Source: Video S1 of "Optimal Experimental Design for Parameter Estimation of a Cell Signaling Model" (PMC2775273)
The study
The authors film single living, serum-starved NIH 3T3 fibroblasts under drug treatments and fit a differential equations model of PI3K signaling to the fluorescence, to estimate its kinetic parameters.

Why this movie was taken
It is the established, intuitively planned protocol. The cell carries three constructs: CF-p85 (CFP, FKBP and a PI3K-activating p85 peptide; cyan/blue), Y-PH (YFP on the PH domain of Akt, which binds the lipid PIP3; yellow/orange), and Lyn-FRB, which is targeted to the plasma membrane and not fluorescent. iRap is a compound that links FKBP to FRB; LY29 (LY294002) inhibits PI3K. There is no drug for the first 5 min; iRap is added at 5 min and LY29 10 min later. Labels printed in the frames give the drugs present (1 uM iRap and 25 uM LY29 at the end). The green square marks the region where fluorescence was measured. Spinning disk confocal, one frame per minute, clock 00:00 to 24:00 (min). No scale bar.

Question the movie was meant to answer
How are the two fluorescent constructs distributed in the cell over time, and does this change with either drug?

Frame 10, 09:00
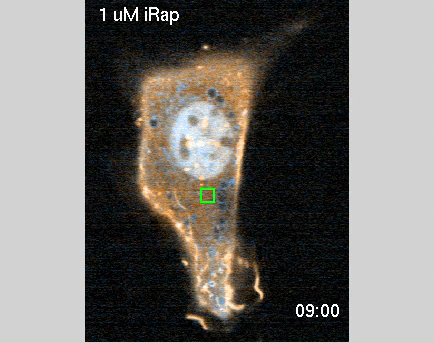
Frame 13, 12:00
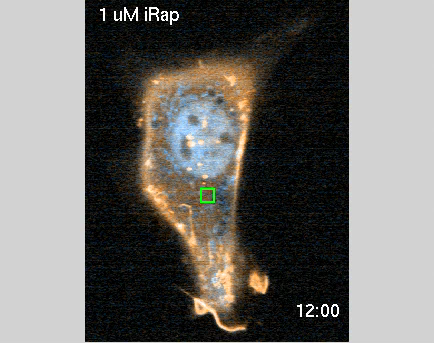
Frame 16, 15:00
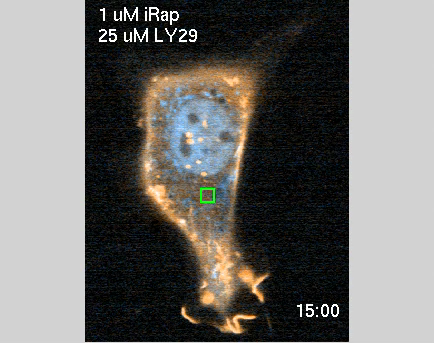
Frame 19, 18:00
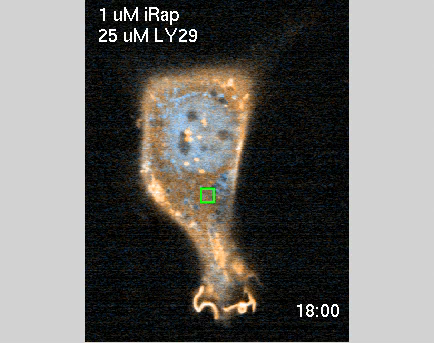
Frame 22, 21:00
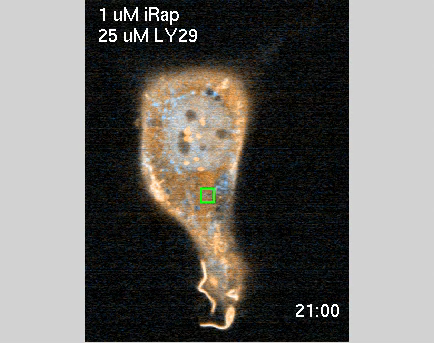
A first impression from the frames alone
Captured CF-p85 marks internal membranes that gain little Y-PH. Seen: within 2-3 min of the iRap label, CF-p85 appears in patches and puncta beside the nucleus, where Y-PH stays low even at 12:00-15:00 when margins are Y-PH-rich. Inference: Lyn-FRB on endomembranes probably captures the PI3K-binding peptide where little PIP3 builds up, through lack of PIP2, local phosphatase or inactive kinase. If so, part of the cytosolic CF-p85 loss feeds an unproductive pool, and a model equating that loss with plasma-membrane PI3K would overestimate the productive enzyme. Direct aggregation of CF-p85 by iRap is an alternative.

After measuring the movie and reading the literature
Drug-captured PI3K activator also labels internal structures
In two of three filmed cells by measurement, the PI3K-activating protein captured by the linking drug also appears on spots inside the cell, and those spots gain far less of the PIP3 sensor than the cell edge does while the kinase is active; what the spots are and why was not tested.

Decisive controls are missing: Lyn-FRB is dark, no cell lacks it, and no organelle or PI(4,5)P2 marker is present. What follows establishes a pattern, not its cause.

CF-p85, the PI3K-activating fusion, is meant to move to the plasma membrane when iRap links it to Lyn-FRB. The first reader noticed that some goes to spots beside the nucleus that the PIP3 sensor Y-PH ignores. By measurement this holds in 2 of 3 cells. In the main cell no interior spots pass threshold before the drug; they appear at 07:00-08:00 and then fill 3-4% of the interior. With PI3K active, the edge gains about 1.7 units of Y-PH per unit of CF-p85 and the spots about 0.15; in S2 the figures are about 1.2 and 0.0-0.1. Two vacuoles in the main cell, dark in both probes beforehand, become rimmed by CF-p85 relative to their surroundings while Y-PH changes little. S3 looks similar by eye, but its cyan noise defeats the detector.

Several results narrow the claim. Main-cell spots carry a small Y-PH excess in all seven sampled frames, no lower in LY29, so 'little' is right and 'none' is not. Absolute rim brightness hardly rises; the ratio grows because the surrounding cytosol empties, so unmasking of an existing membrane pool is not excluded. The broad perinuclear zone gains both probes equally against lower cytosol. In S2 the juxtanuclear patch keeps its CF-p85 as the cytosol empties, but its later rise is small and uneven.

The likeliest account is capture by Lyn-FRB on internal membranes, perhaps with later delivery from the surface. That is inference from rims, timing and persistence in LY29, and from Lyn's known passage through the Golgi. Why PIP3 does not build up is untested. A recent preprint finds PI3K lipids confined to the plasma membrane and cites absent substrate. Akt-PH can mark endosomes when its lipid is made there, so low Y-PH is informative.

The paper mentions both probes on internal membranes and adds a correction. In the text read it does not say that they differ, although the blue patches are plain in Figures 1B and 2D. Whether an unproductive pool biases its parameters was not tested.

Verdict: a real pattern, measured in two of three cells; a known kind of side effect of Lyn-anchored recruitment, with the contrast between the probes as the only new part.

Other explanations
Probabilities are as contributors and overlap.
1. Later delivery from the plasma membrane by endocytosis (about 30%). For: S2 patch 155 at 08:00 to 186 at 24:00, edge 198 to 191, nucleus 165 to 123-127. Against: non-monotonic (173 at 14:00, 167 at 20:00), focus not controlled, and main-cell spots are there within 2-3 min.
2. Weak real Y-PH recruitment (about 25%). For: small excess in 7 of 7 sampled main frames. Against: not reduced by LY29; S2 spots scatter about zero (-7.5 to +3.7).
3. Unmasking of a pre-existing membrane pool as cytosol empties (about 12%). For: absolute rim CF-p85 hardly rises or falls. Against: dark vacuole centre gains absolute CF-p85; emptying without any membrane pool would leave the rim ratio at 0.66.
4. iRap-driven CF-p85 aggregation without FRB (about 10%). For: no FRB-free control. Against: rims, juxtanuclear layout in S2.
5. Cyan autofluorescence or bleaching (about 3%). Against: vacuoles dark in cyan and no spots before drug.

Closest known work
Nearest: PMC2775273 (source, opened): acknowledges internal-membrane recruitment for both probes. Left as new: the measured difference between the probes at internal spots, in 2 of 3 cells.
PMC13193016 (2026 preprint, keyword passages opened): EGF-driven PIP3 and PI(3,4)P2 restricted to plasma membrane, no detectable endosomal PI3K; cites studies that such compartments lack PI(4,5)P2. Same: lipid sensor only at the plasma membrane. Differs: receptor signalling; here the activator itself sits on internal structures.
PMC6400549 (keyword passages opened): Lyn11-FRB with FKBP-iSH2; PH-Akt goes to endosomes when PI(3,4)P2 is made there by LepB, so the sensor can report internal lipid. Differs: internal capture by Lyn-FRB not examined in those passages.
PMC2518103 (keyword passages opened): same system in HL-60, describes plasma-membrane recruitment.
PMC7531007 (keyword passages opened): newly made Lyn passes through the Golgi.
PMC6826292 (abstract in search only): Lyn among palmitoylated proteins, many of which are trapped in the Golgi when acid sphingomyelinase is lost.

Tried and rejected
First segmentation script gave no output, rewritten. S3 spot counts rejected: 3.2% positive in frame 1. Broad perinuclear ring rejected: both probe ratios reach 1.43. Vacuole tracking after about 12:00 rejected: tracker drifts, and the third seed merged with the second vacuole, so only two are counted. S2 patch gain after LY29 washout is small and non-monotonic (173 at 14:00, 173 at 16:00, 167 at 20:00, 186 at 24:00), so I no longer rest anything on it. S2 edge Y-PH is near display saturation, so its Y/C is a lower bound. Size of the internal pool not estimated. The literature search, up to the session's limit, found no paper reporting internal Lyn-FRB capture of iSH2; it covers open titles and abstracts only.

